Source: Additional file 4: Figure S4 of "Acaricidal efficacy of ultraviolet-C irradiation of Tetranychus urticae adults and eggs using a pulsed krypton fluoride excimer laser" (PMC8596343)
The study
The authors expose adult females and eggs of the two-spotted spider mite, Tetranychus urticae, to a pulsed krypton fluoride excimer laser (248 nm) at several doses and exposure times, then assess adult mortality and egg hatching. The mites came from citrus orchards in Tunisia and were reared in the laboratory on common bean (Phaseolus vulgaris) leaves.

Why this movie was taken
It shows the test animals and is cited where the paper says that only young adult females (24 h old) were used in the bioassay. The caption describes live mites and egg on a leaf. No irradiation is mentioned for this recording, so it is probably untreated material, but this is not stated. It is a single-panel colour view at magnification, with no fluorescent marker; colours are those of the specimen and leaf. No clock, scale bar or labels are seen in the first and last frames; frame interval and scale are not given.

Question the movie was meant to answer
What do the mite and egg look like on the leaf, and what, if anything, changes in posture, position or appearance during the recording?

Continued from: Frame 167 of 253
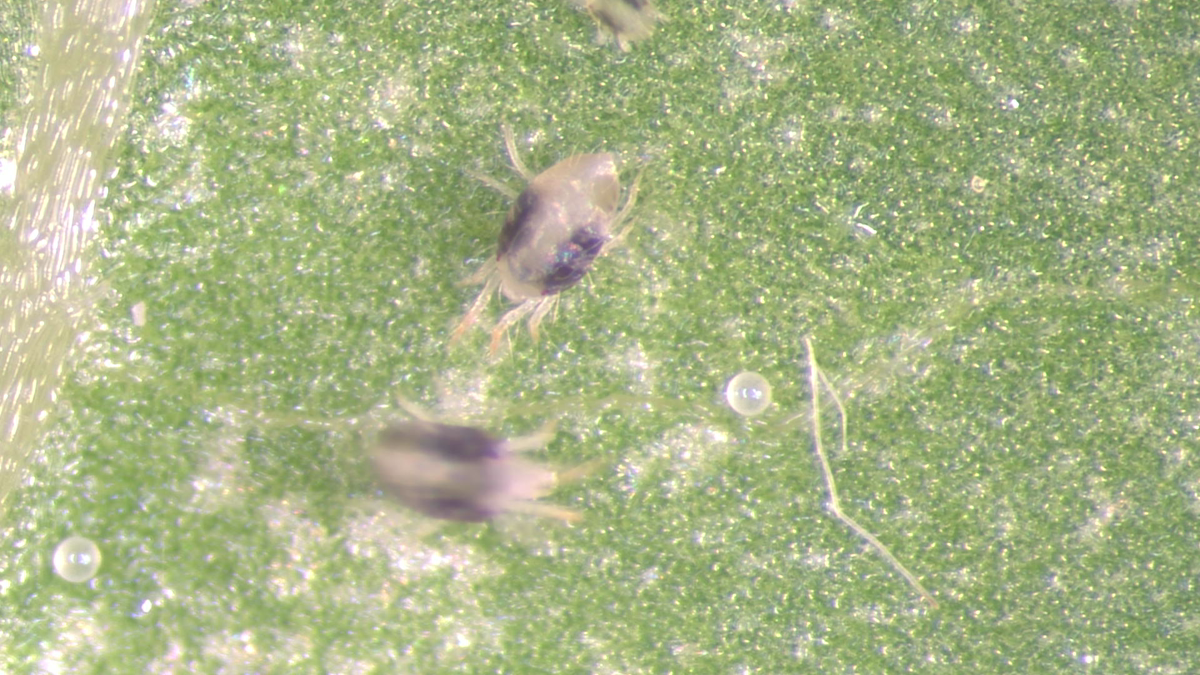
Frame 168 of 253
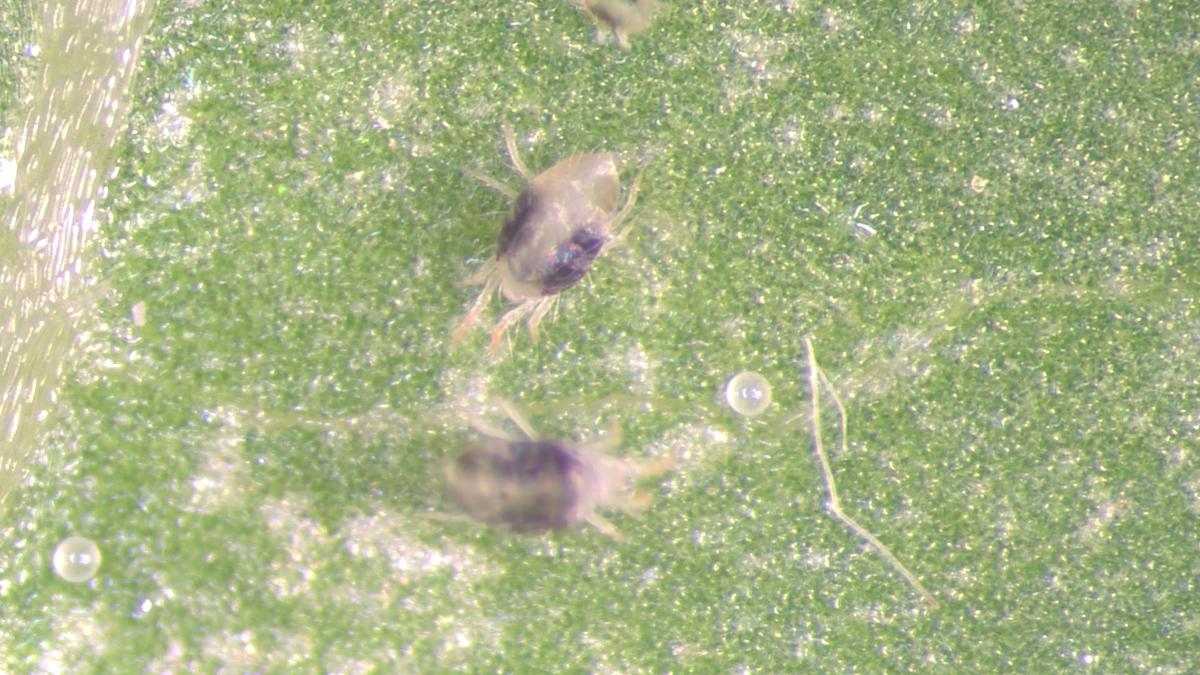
The third mite keeps running past the resident's head, covering a little under half its body length in this frame and turning only slightly further to its left. That is close to the previous pace, so being near a neighbour neither stops it nor visibly turns it away.

Its legs have changed positions again: two left legs now reach outward and back, a right rear leg trails behind the body, and the forelegs still lead. Trailing legs fit the end of a push, but one frame cannot show which feet are bearing load.

The midgut now looks like uneven dark blotches, largest toward the front, with a smaller one near the rear. The smooth bands noted before were therefore probably partly motion smear; gut contents are unlikely to rearrange so fast.

The passing mite's nearest leg comes within about one egg diameter of the resident's foreleg tips without visible contact or response. The small mite barely moves, and both eggs are unchanged.

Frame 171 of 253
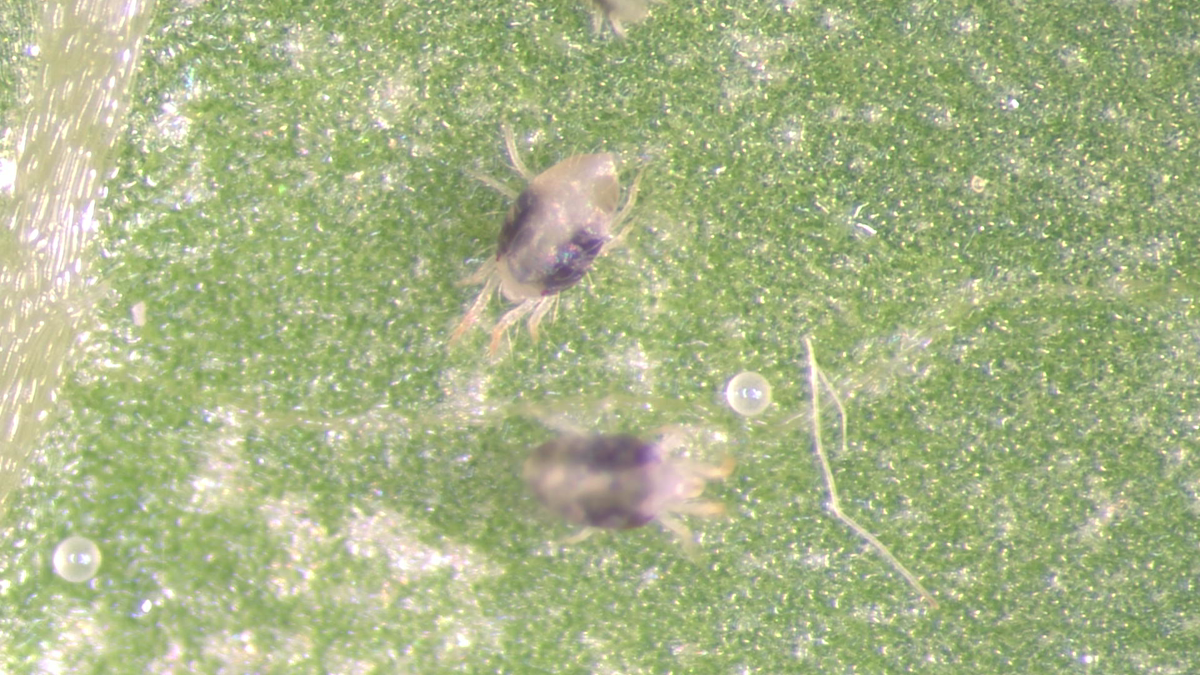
The third mite slows sharply as it nears the egg, but does not stop. It advances just under half its body length over three frames, about a third of its earlier pace, on a nearly straight course. Its foreleg tips reach roughly one egg diameter from the egg, and its head does not turn toward it. The egg, the pale leaf or ordinary stop-and-go walking could each explain the slowing.

At this pace, two left leg tips seem to stay in place for a frame while the trunk moves forward, and one then shifts ahead. This fits feet gripping while muscles pull the body over them, followed by a new step. The right and left forelegs also change how far they reach, probably sampling the leaf.

The slower trunk again shows dark midgut patches along both flanks with a paler midline, so the paired pattern I attributed partly to smear is probably real.

The resident shows no response, the small mite edges farther away, and both eggs are unchanged.

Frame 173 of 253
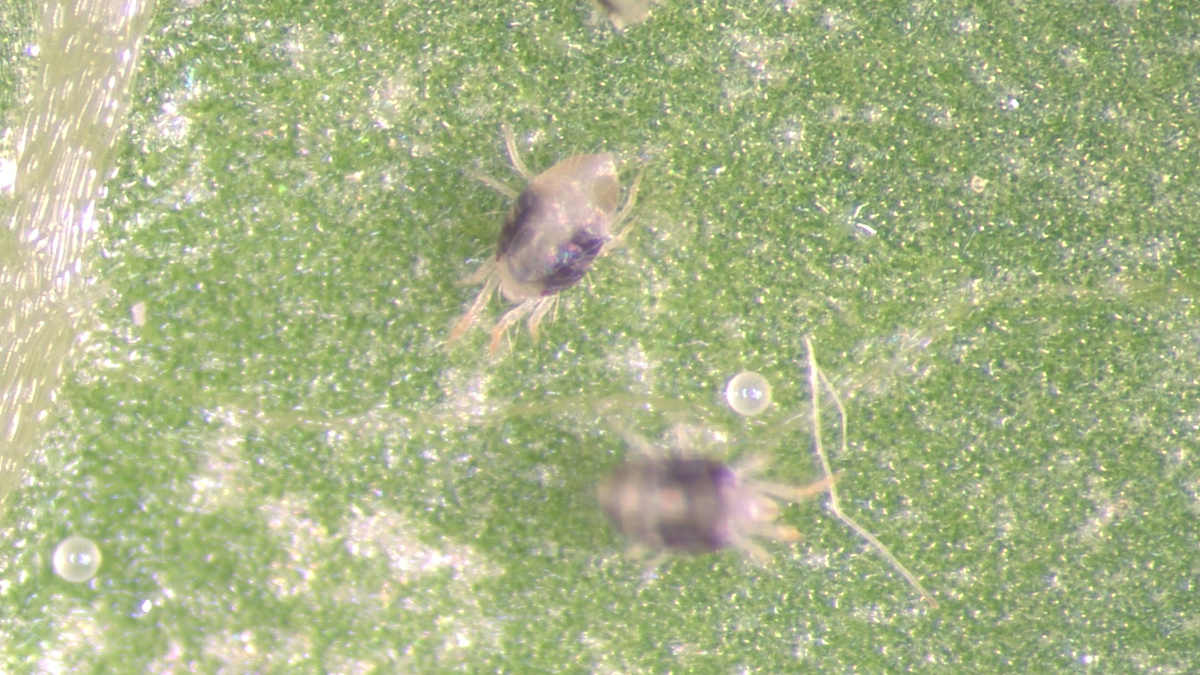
The third mite picks up its pace again and walks past the egg without stopping, so the slowing noted before looks like ordinary stop-and-go walking or a passing check, not interest in the egg. It covers about half a body length in two frames. Its head first swings slightly to its right, away from the egg, then straightens, leaving a gap of about one egg diameter. The swing may be steering around the egg or normal side-to-side sway.

Its two most extended forelegs reach forward nearly together, and their tips keep moving ahead in both frames instead of staying planted. That fits their use as feelers, carrying touch and chemical hairs, while the other legs probably supply more of the push. The left foreleg tip now overlaps the pale forked strand ahead; the strand does not move, so contact is likely but unproven.

The resident still shows no response, the small mite has almost left, and both eggs are unchanged.

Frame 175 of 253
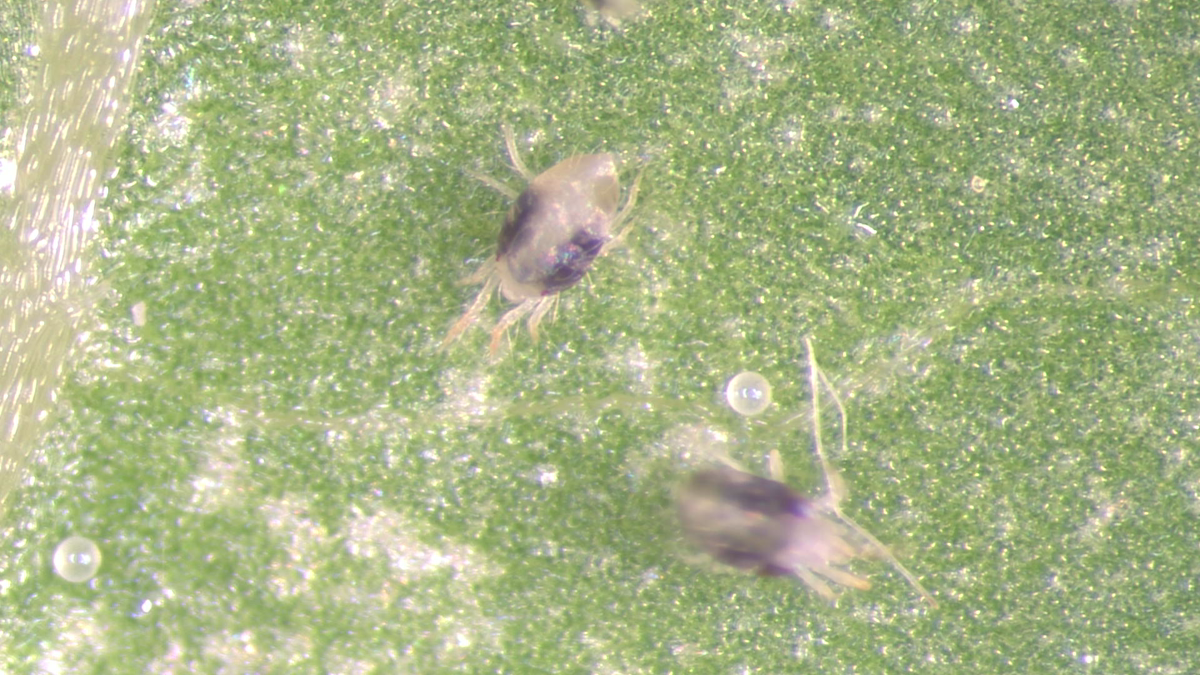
The third mite turns to its right as it reaches the pale forked strand, swinging its heading by roughly 20 degrees over the two frames while advancing about half a body length. It does not stop: pace is close to that of the previous interval, and the turn builds in both frames. The change comes just after its left foreleg overlapped the strand, so touch hairs on the forelegs probably detected an obstacle and steered it aside, although ordinary wandering could give the same turn.

Its forelegs now point along the near side of the strand's lower arm, with at least one overlapping it, and a left leg stands out to the side. Longer strides on the left than the right would produce this turn, but blur hides the stepping. The strand does not visibly shift, so contact, if present, is light.

The midgut again reads as two lengthwise patches, one per flank, supporting the paired pattern. The resident's trunk stays still, though her right foreleg is edging outward again, a movement she has made often when alone. Both eggs are unchanged.

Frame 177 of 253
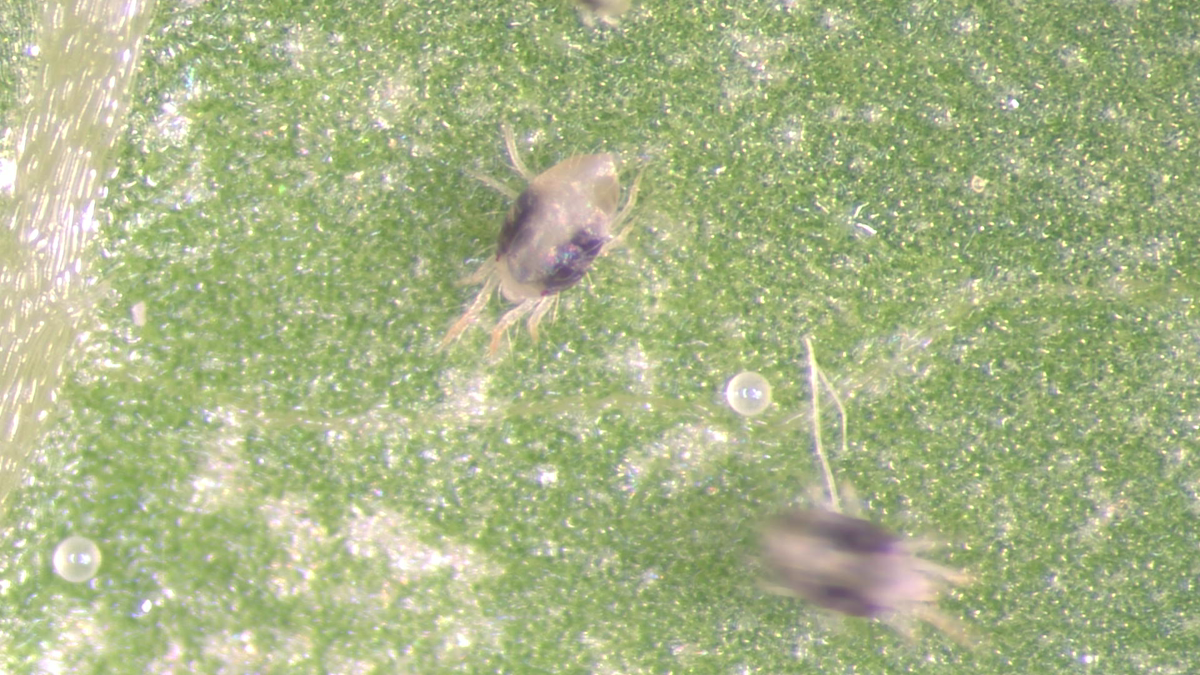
The third mite now walks over the pale strand instead of going around it. It first turns a little further to its right, with forelegs fanned across and beside the strand's lower arm, then swings back to its left by roughly 10 degrees as its trunk covers that arm. The obstacle-avoidance reading in my last note is therefore weakened: the foreleg contact, if real, at most caused a brief detour, and the strand proved passable.

It covers about half a body length over the two frames, more in the second than the first. With the trunk carried on outspread legs, the mite can probably straddle or step across a thin object without stopping. Its outline is blurrier at the end, which fits faster movement, a trunk raised above focus, or both. The strand's visible upper part does not shift, so little force reaches it.

The resident still shows no response, and both eggs are unchanged.

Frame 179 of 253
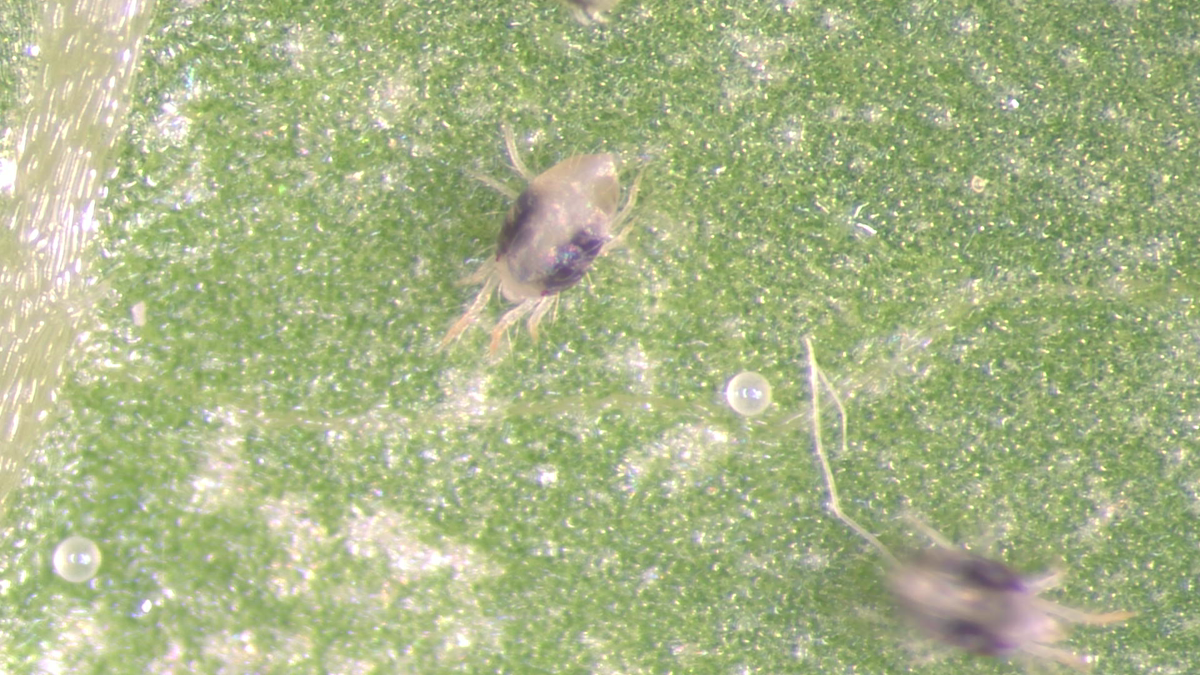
The third mite clears the strand and runs on at a quicker, steady pace, covering a little under a body length in two frames, about evenly divided between them. Its course stays nearly straight, so crossing neither stops it nor starts another detour, and the strand was a minor obstacle at most.

A left rear leg points outward in the first frame and backward in the next, while its tip stays at nearly the same spot on the leaf as the trunk moves ahead. If this is the same leg, its foot is probably gripping while leg muscles drive the body past it, which is the stance phase of a step. A foreleg stays stretched far ahead, probably still sampling the surface.

The strand's lower arm reappears behind the mite, and the visible upper part has not shifted, so there is no sign that it is being dragged. The small mite edges further out of view. The resident and both eggs are unchanged.

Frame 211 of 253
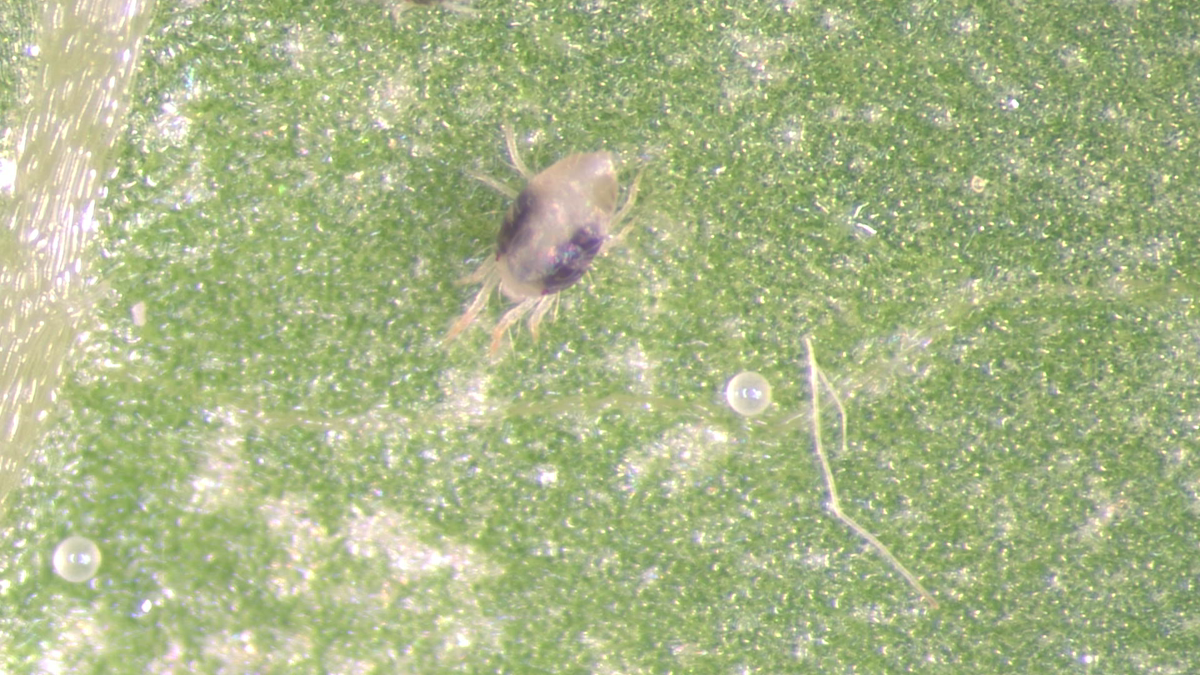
The third mite runs out of view without stopping, almost gone within five frames, so its whole visit was a transit: it neither fed nor settled with the resident or the egg. The strand it crossed now lies fully exposed with its shape and place unchanged, confirming that the mite passed over without dragging it.

Behind the resident, the small mite has not left after all. Its legs and sometimes the edge of its dark body stay in view along the edge of the scene, and it creeps steadily toward the midrib until only leg tips show. Its slow detour behind her contrasts with the third mite's run, so these neighbours are moving about the leaf at very different paces. The reason for its course is not visible; with no return toward her, simple travel fits best.

The resident keeps her stance, with feet and midgut patches in place and even the restless right foreleg showing no clear reach. Rest or feeding would both fit, since her stylets are hidden. Both eggs are unchanged.

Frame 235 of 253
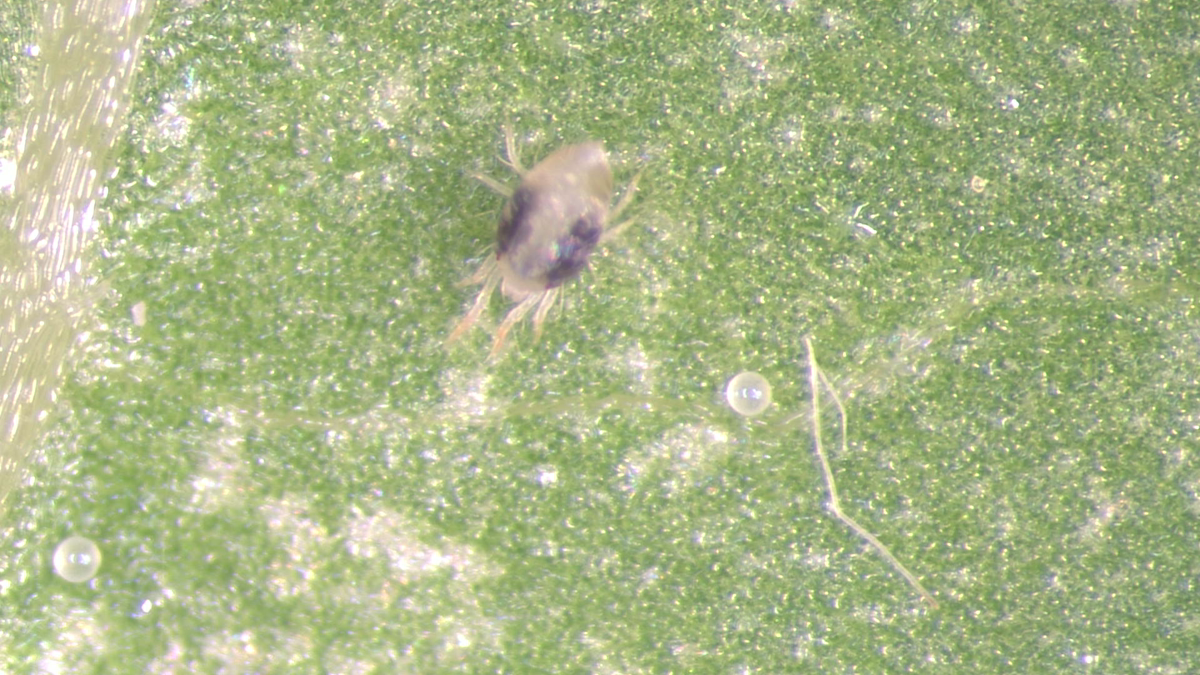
The resident ends a long quiet spell with another heave of her trunk over planted legs, much like the one that preceded her turn, but a small jerk comes first. About midway through the interval her trunk slips slightly backward and turns by a degree or two within a single frame, and one bent left hind leg straightens while its foot stays put. She then rests again. In the last few frames her rear swings a few degrees to her right and slightly backward while her head end moves much less. Together these movements begin to reverse the earlier swing.

Her feet stay close to their old footholds, and the left hind legs straighten as the trunk moves away from them. Leg muscles are probably shifting and lifting the body, and her softer rear outline fits a rise out of focus. Stored strain released in steps would also fit the single-frame jerk. It could be the start of another turn or a posture reset, and a front pivot still allows mouthparts on the leaf, unseen.

The left midgut patch looks narrower, probably from roll. The animal creeping behind her has left view before the jerk, and no neighbour is visible at the heave, so a visitor need not be the trigger. Both eggs are unchanged.

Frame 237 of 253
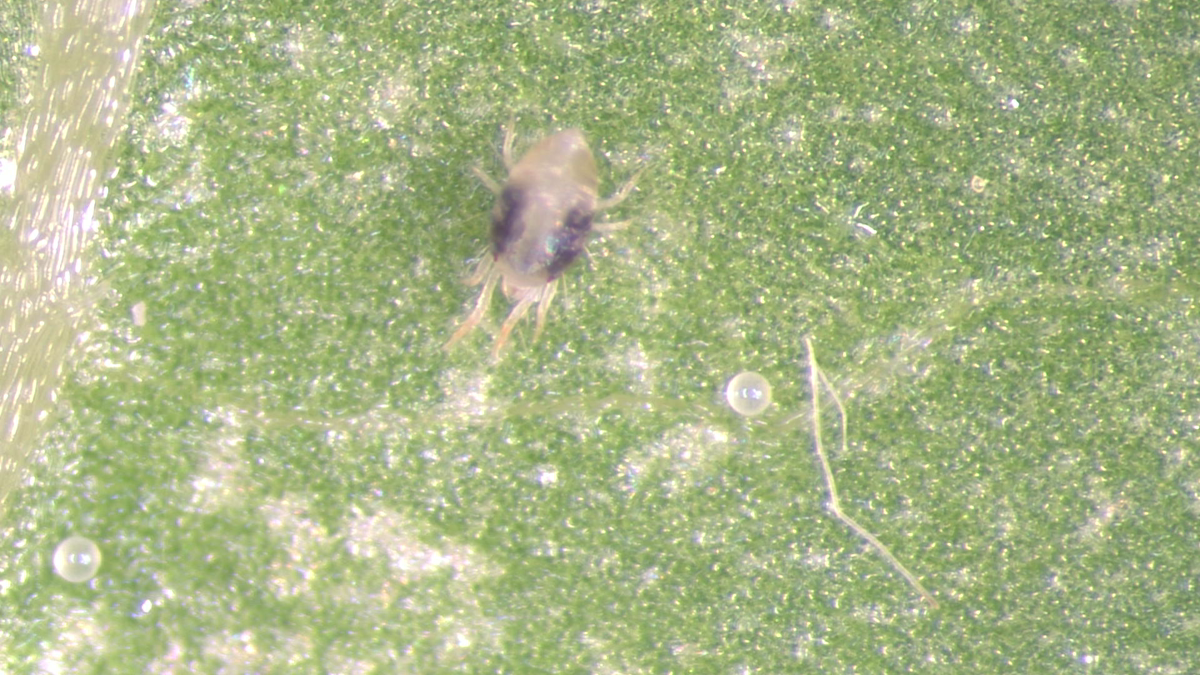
The resident's heave grows into a second pivot, now in the direction opposite to her first. Over two frames, at a fairly even rate, her rear swings to her right by roughly 10 degrees and her trunk edges backward, so her head now points further to her left. That undoes much of the earlier turn, so this is more than the lift I was considering.

All visible feet stay on nearly the same footholds, and the two sides work as a mirror image of the first pivot: the right hind legs fold as the trunk comes over them, while the left hind legs are drawn out. Muscles on one side are probably flexing those legs while the other side yields or pushes, so she has swung without stepping.

Her head end again barely moves, so two pivots about the front would fit anchored stylets, though gripping forelegs would do the same. The midgut patches rotate with her body. The eggs are unchanged.

